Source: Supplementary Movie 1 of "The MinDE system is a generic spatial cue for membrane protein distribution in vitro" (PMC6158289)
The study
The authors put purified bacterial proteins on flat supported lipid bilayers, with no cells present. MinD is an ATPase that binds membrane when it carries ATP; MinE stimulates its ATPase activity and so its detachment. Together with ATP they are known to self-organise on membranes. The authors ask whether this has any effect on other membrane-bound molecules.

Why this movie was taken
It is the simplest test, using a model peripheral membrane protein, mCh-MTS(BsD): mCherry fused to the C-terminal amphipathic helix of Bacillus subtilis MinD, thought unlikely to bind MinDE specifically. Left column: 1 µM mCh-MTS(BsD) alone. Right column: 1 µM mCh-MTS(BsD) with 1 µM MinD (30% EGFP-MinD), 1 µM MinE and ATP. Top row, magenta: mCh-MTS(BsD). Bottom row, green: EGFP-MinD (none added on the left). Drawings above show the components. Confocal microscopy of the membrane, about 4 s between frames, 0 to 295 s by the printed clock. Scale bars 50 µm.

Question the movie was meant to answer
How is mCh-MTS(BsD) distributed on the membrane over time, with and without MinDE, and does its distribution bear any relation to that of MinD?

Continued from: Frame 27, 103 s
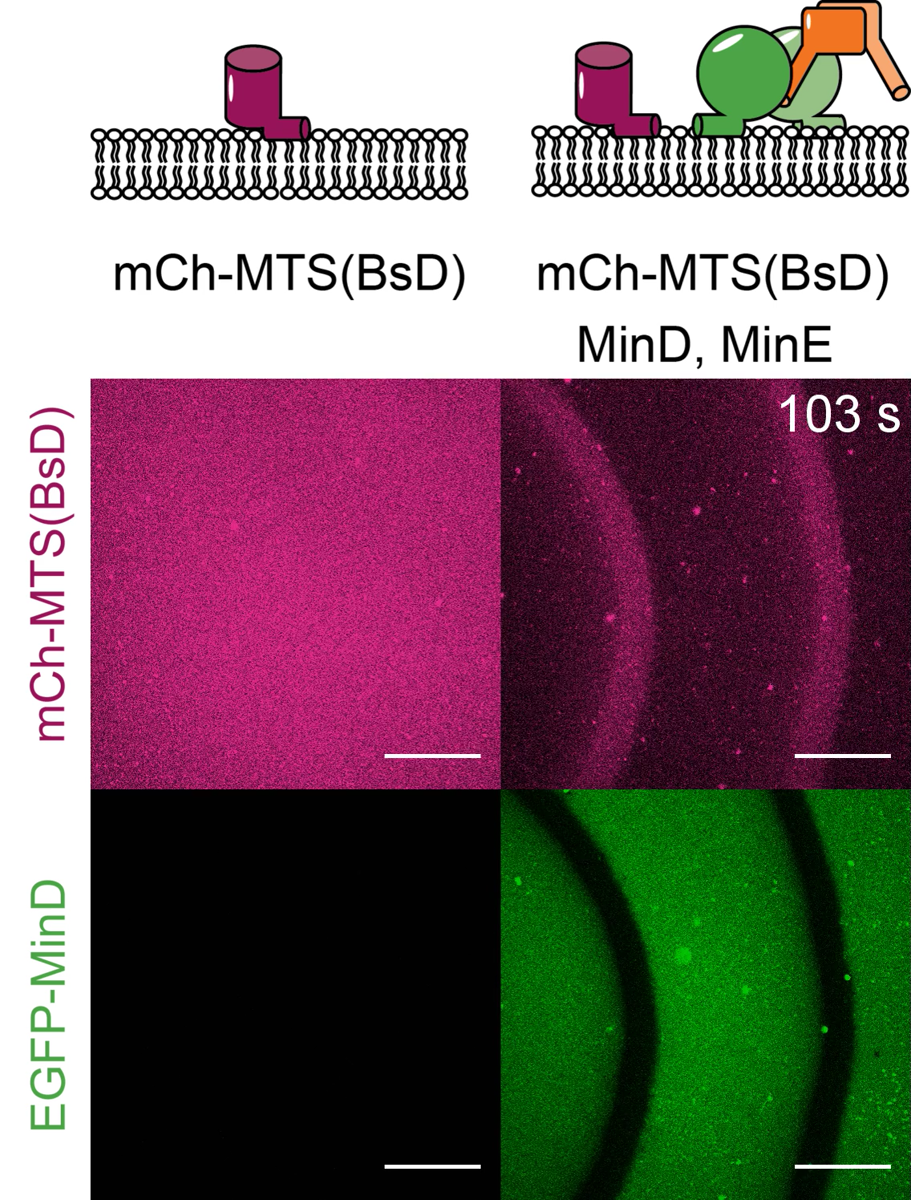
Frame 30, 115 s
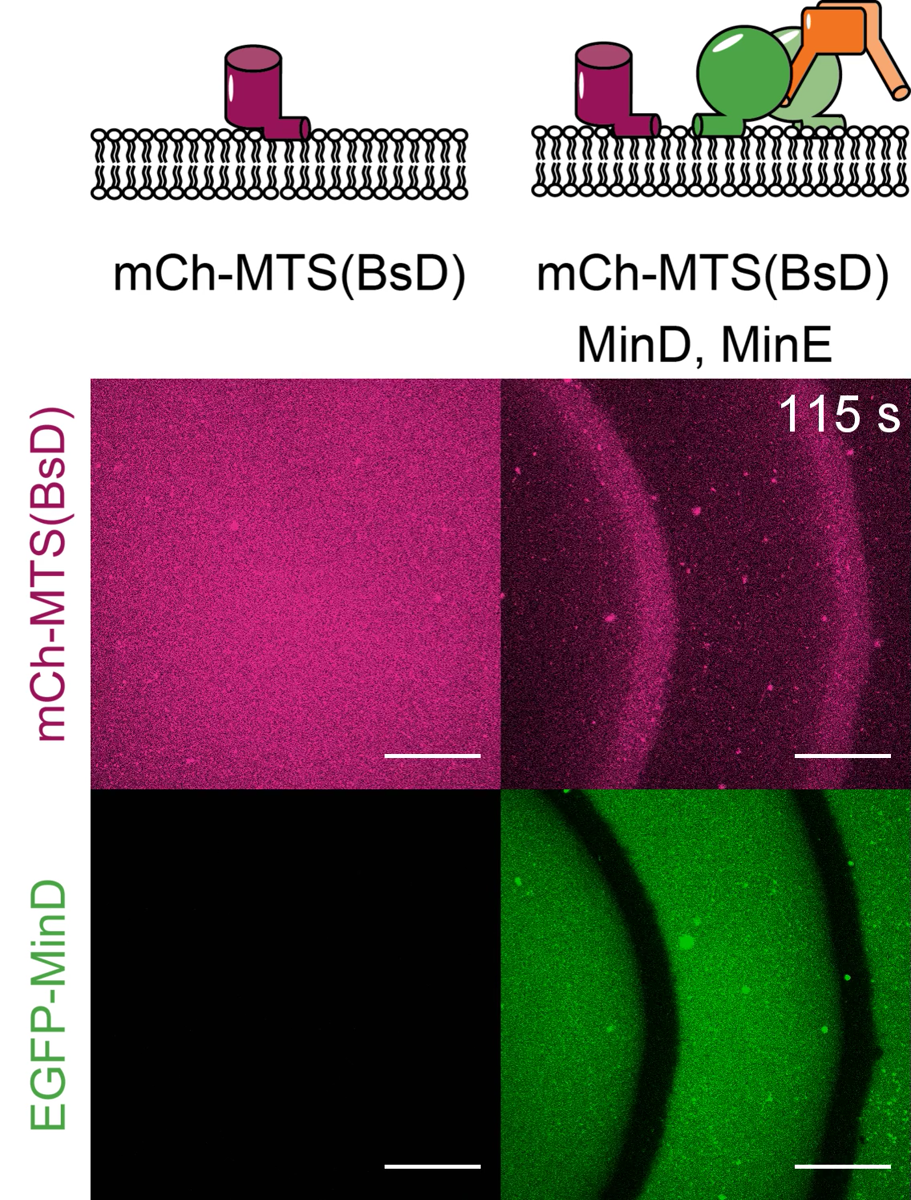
MinDE keeps its steady cycle, but MinD is again released early at one site. A small MinD-poor patch, about 12 µm ahead of the outer release edge at 103 s, enlarges through 107 and 111 s and merges with the edge by 115 s, leaving a brief bulge. It surrounds a fixed mCh-MTS(BsD) spot, which brightens as MinD clears around it. Because such patches stay small until the wave arrives, a cluster or defect probably tips only MinD already close to detaching. They do not start waves of their own.

Elsewhere, both release edges advance roughly 10 µm in 12 s and stay just over 100 µm apart. MinD returns around the fixed spot at the rear of the outer gap, which keeps its EGFP-MinD. mCh-MTS(BsD) shifts with both gaps, and its layer without MinDE remains even.

The round EGFP-MinD body drifts about 6 µm along the band. The inner release edge is now only several micrometres away, so its response should soon be testable.

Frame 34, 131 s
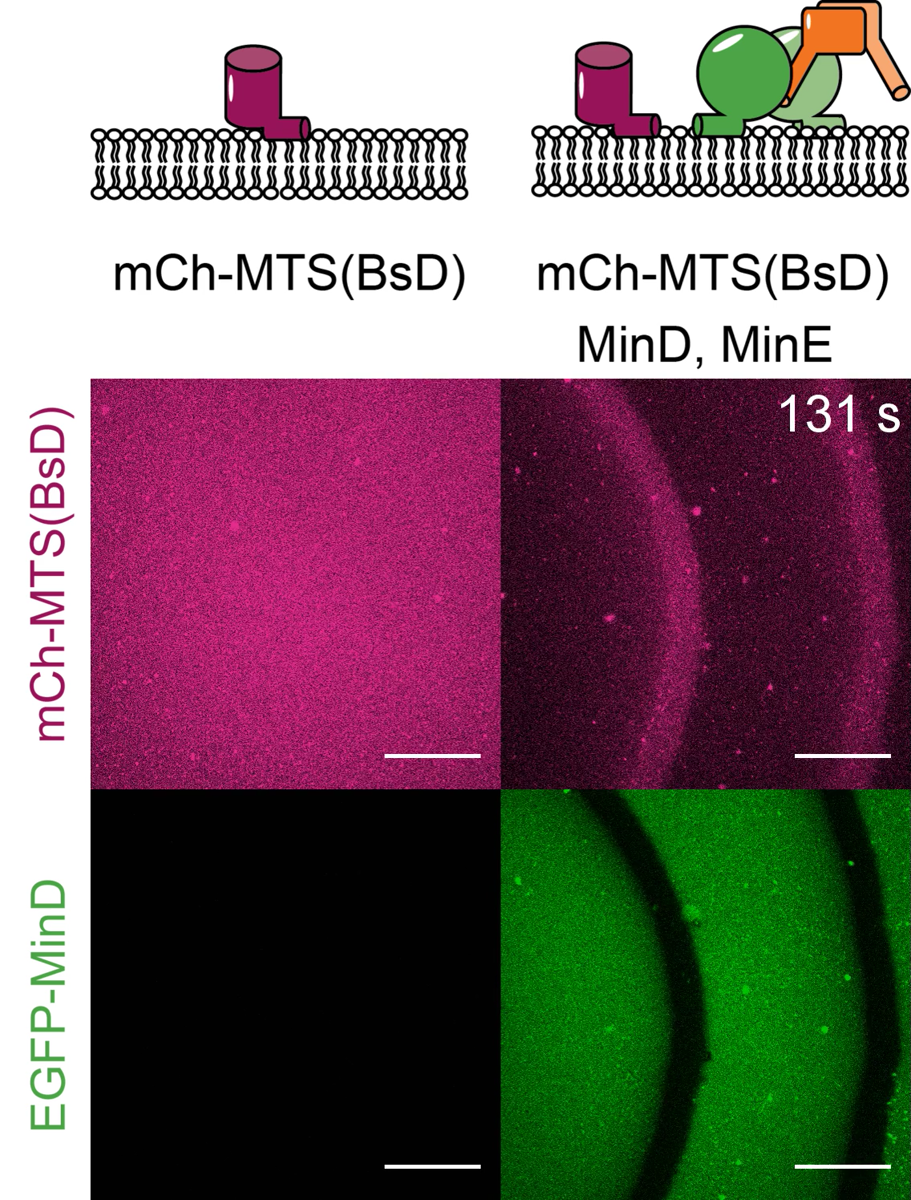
MinDE holds its steady cycle: both MinD-release edges advance about 14 µm in 16 s, stay just over 100 µm apart, and MinD rebinds behind them at a matching rate. mCh-MTS(BsD) moves with both gaps, and its layer without MinDE stays even. No broad fourth release zone is visible yet. A cycle of about 2 min would start it soon, since the third began at the border at 15–19 s.

MinD is released early ahead of the inner edge at two sites, almost certainly the same two that opened ahead of the previous edge at 0–11 s. One opens about 10 µm ahead at 119 s, stays small and merges by 131 s, when a bright mCh-MTS(BsD) spot is evident there. The other opens at 131 s, about 124 s after its first opening, at a fixed spot already bright in mCh-MTS(BsD). Their return after one wave period points to lasting local clusters or membrane defects that trigger MinD already nearly ready to detach.

The round EGFP-MinD body drifts about 16 µm more along the band and dims from about 123 s, before the edge reaches its side. Wave-driven release is therefore not needed to explain the dimming; lifting out of focus or dispersal is likelier.

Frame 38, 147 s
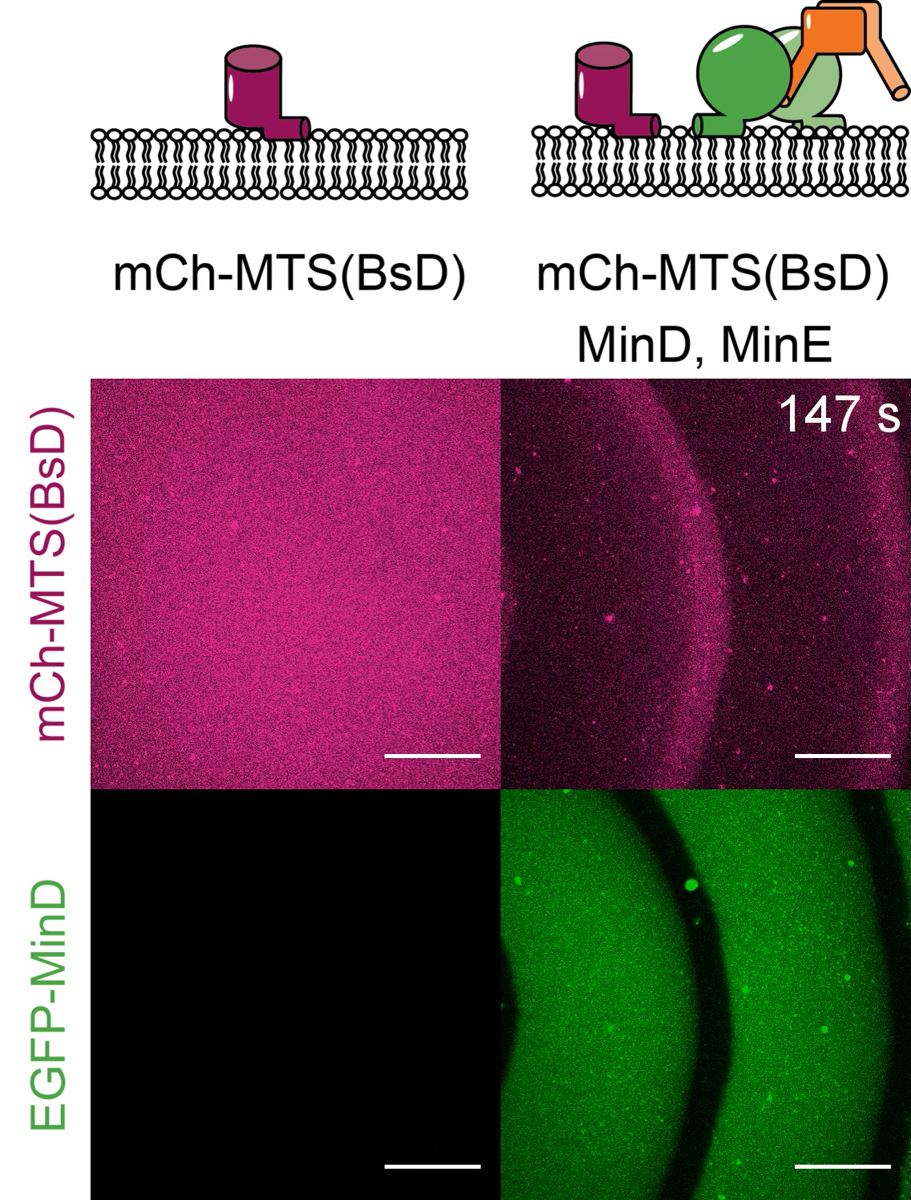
MinDE starts another release cycle where the repeating wave train predicted it. A fourth MinD-poor zone begins at about 135–139 s as a small notch at the concave border, at the same fixed spot where the third began at 15–19 s, and its convex edge reaches roughly 8 µm into view by 147 s. Matching stages of the two waves are about 120–124 s apart, close to the 2 min estimated from speed and spacing. The new edge trails the next by about 110 µm, and that edge advances about 13 µm in 16 s. mCh-MTS(BsD) begins to populate the new zone, still faintly, while its layer without MinDE stays even.

The round EGFP-MinD body becomes compact and bright again and stays so as the release edge passes. Its earlier dimming was therefore not dispersal, and a focus change is likelier. It still drifts about 15 µm along the band without an obvious mCh-MTS(BsD) counterpart. It probably holds aggregated MinD outside the ATPase cycle. The nearby early-release site is now engulfed and keeps its bright mCh-MTS(BsD) spot and a little EGFP-MinD.

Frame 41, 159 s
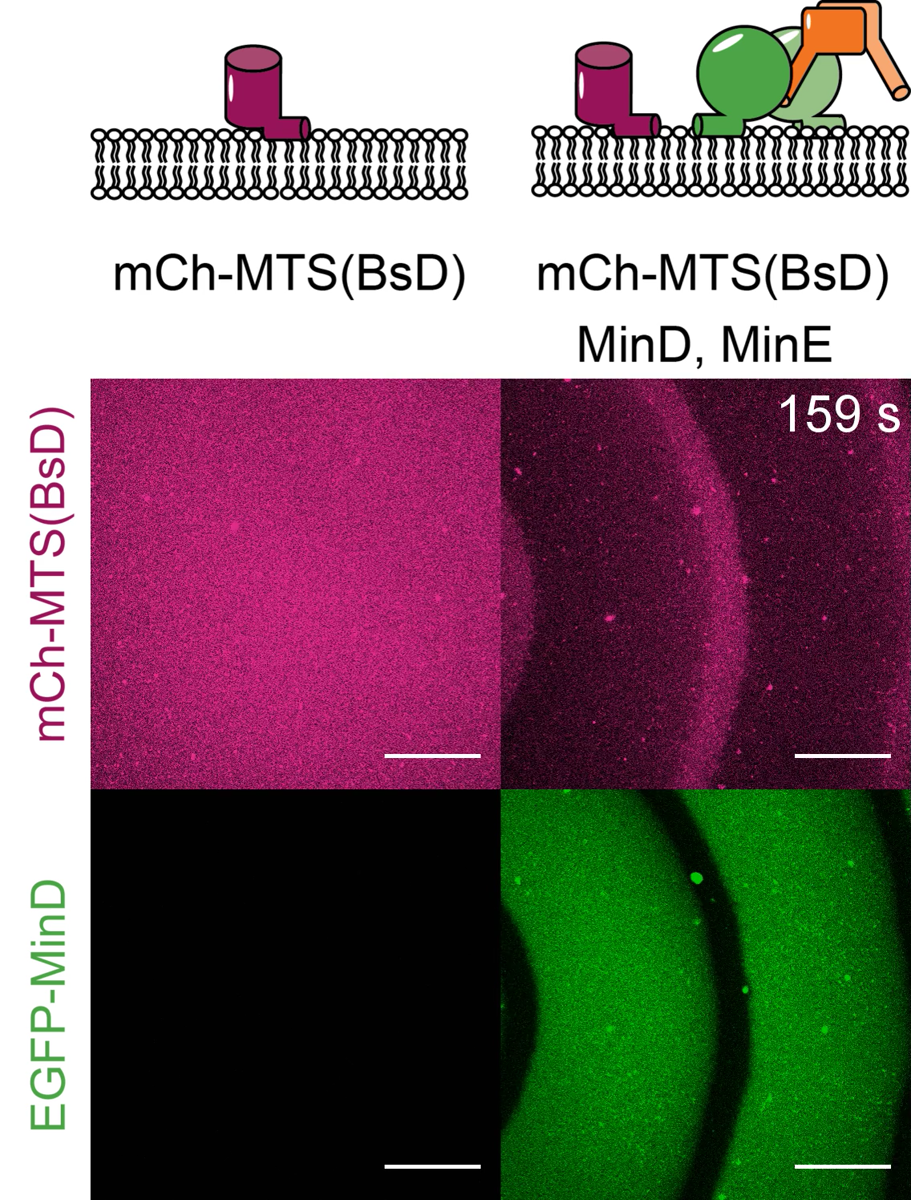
MinDE is carrying the fourth cycle across fresh membrane: MinD's release edge advances from about 9 to 19 µm into view in 12 s, and the third edge advances a similar distance about 110 µm ahead. The spacing of release is thus maintained in the new cycle. MinD has not visibly begun rebinding behind the fourth edge, so this zone is still filling with mCh-MTS(BsD), now clearly up to the same boundary. Its layer without MinDE stays even.

Within the third gap, MinD returns around the fixed spot that earlier triggered early release. At the front, the edge reaches another fixed EGFP-MinD spot, which stays bright and shows clear mCh-MTS(BsD) as it arrives, yet MinD does not clear noticeably early around it. Such clusters therefore probably vary in their ability to hasten release.

The round EGFP-MinD body remains bright while the gap passes, strengthening the case that its MinD is outside the cycle. It drifts only about 4 µm, slower than before, perhaps through temporary contact with the membrane.

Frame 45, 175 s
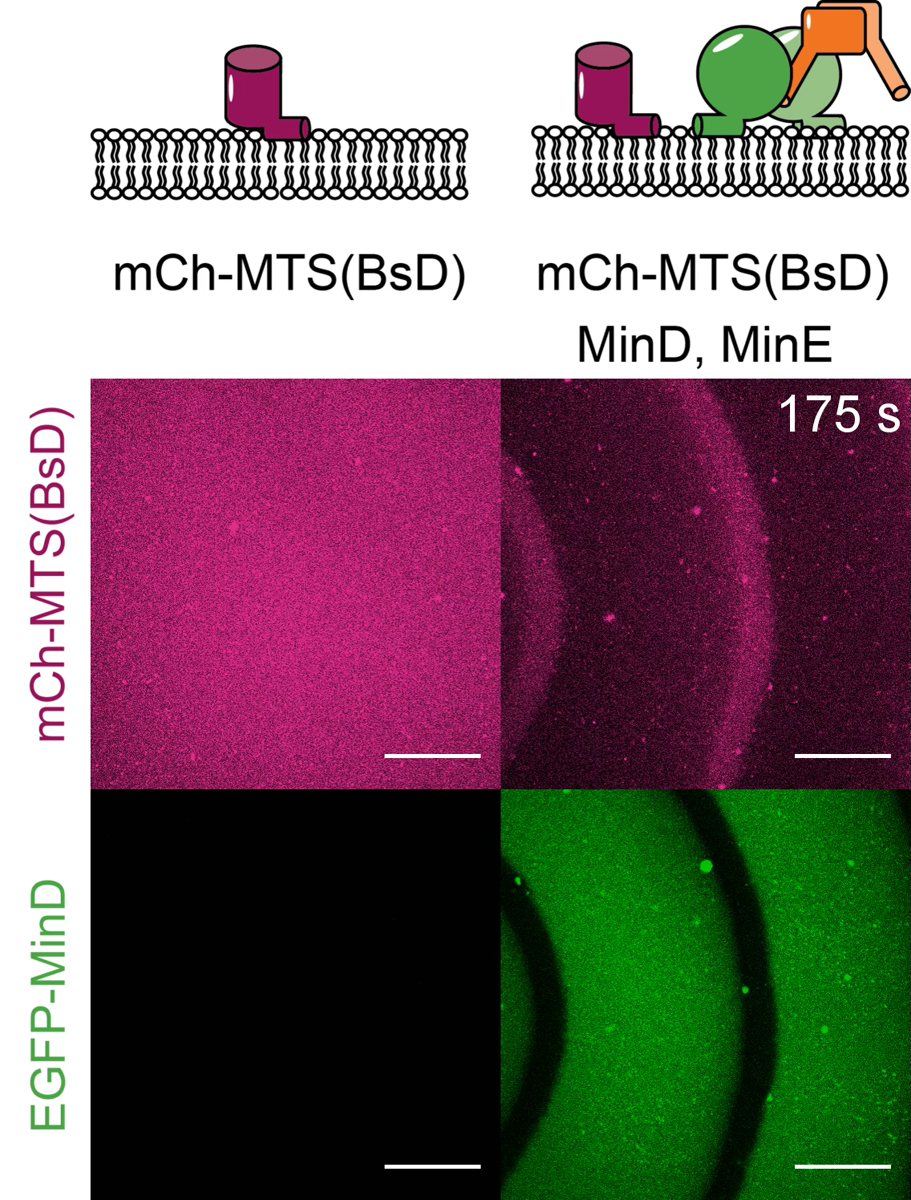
MinD is now rebinding behind the fourth release edge, closing that zone into a complete wave band. EGFP-MinD reappears on its concave side at about 163–167 s, some 25 s after release entered the view, and widens inward of an 18 µm gap much like the third. Both release edges advance 14–15 µm in 16 s, still about 110 µm apart. mCh-MTS(BsD) narrows into a matching fourth band as MinD returns, while its layer without MinDE stays even, so a second wave passage over the same membrane repeats the redistribution.

As the fourth edge reaches a fixed spot rich in both proteins, MinD clears slightly early around it. This is probably the site that did so near 51 s, which would make early release a lasting local property.

The round EGFP-MinD body drifts another 8–9 µm and stays bright as MinD rebinds beside it, having crossed the gap undissolved. This fits an aggregate outside the cycle.

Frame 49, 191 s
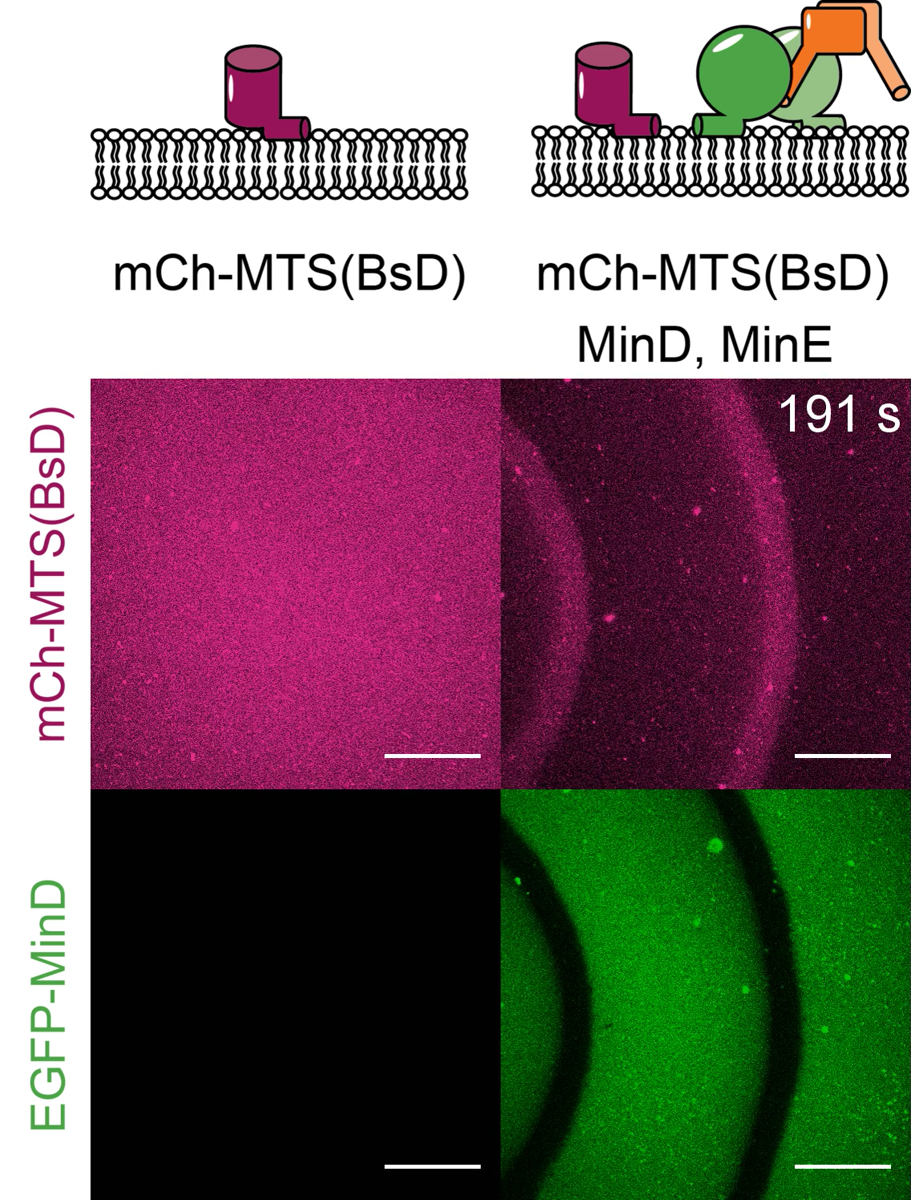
MinD is again released early at what is almost certainly the site that opened near 67 s. By 191 s a small MinD-poor patch lies about 8 µm ahead of the fourth release edge, at a fixed spot bright in mCh-MTS(BsD) that held faint EGFP-MinD at 175 s. The third edge was about as far away when the site last opened, 124 s earlier. A lasting local cluster or defect therefore probably shortens the MinD cycle by the same small amount each time. The interval also fits the wave period of about 120–124 s.

Elsewhere, both release edges advance 13–14 µm in 16 s, about 109 µm apart, and MinD rebinds around fixed spots at the rear of both gaps. mCh-MTS(BsD) now forms a clear fourth band that tracks its gap, while its layer without MinDE stays even.

The round EGFP-MinD body, now beside rebound MinD, drifts about 12 µm and broadens slightly, as a loosely held aggregate might.

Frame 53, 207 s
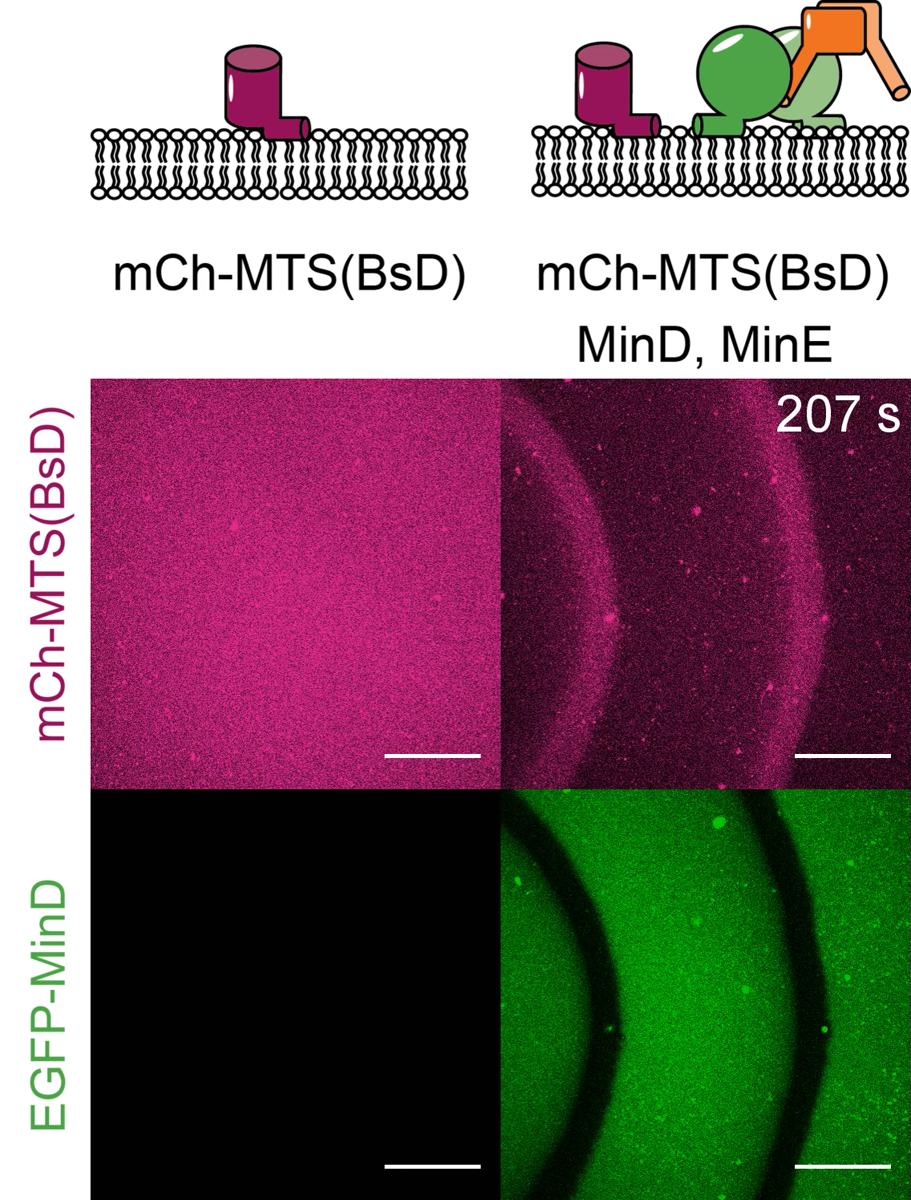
MinDE repeats the early release seen one cycle ago. The small MinD-poor patch ahead of the fourth release edge grows at 195 s and merges with the edge at about 199 s; by 207 s only a slight bulge remains, and the spot inside the gap keeps EGFP-MinD and bright mCh-MTS(BsD). The same merger happened at about 75 s, roughly 124 s earlier, which again fits the wave period and a lasting local property that does not reset the wave.

The outer edge meanwhile reaches a fixed EGFP-MinD spot, but the surrounding MinD leaves on schedule. Holding MinD is thus not enough to hasten release; membrane structure or cluster composition may matter.

Both release edges advance about 15 µm in 16 s, still about 109 µm apart, and mCh-MTS(BsD) follows both gaps while its layer without MinDE stays even. The round EGFP-MinD body drifts another 12 µm along the band, still bright.

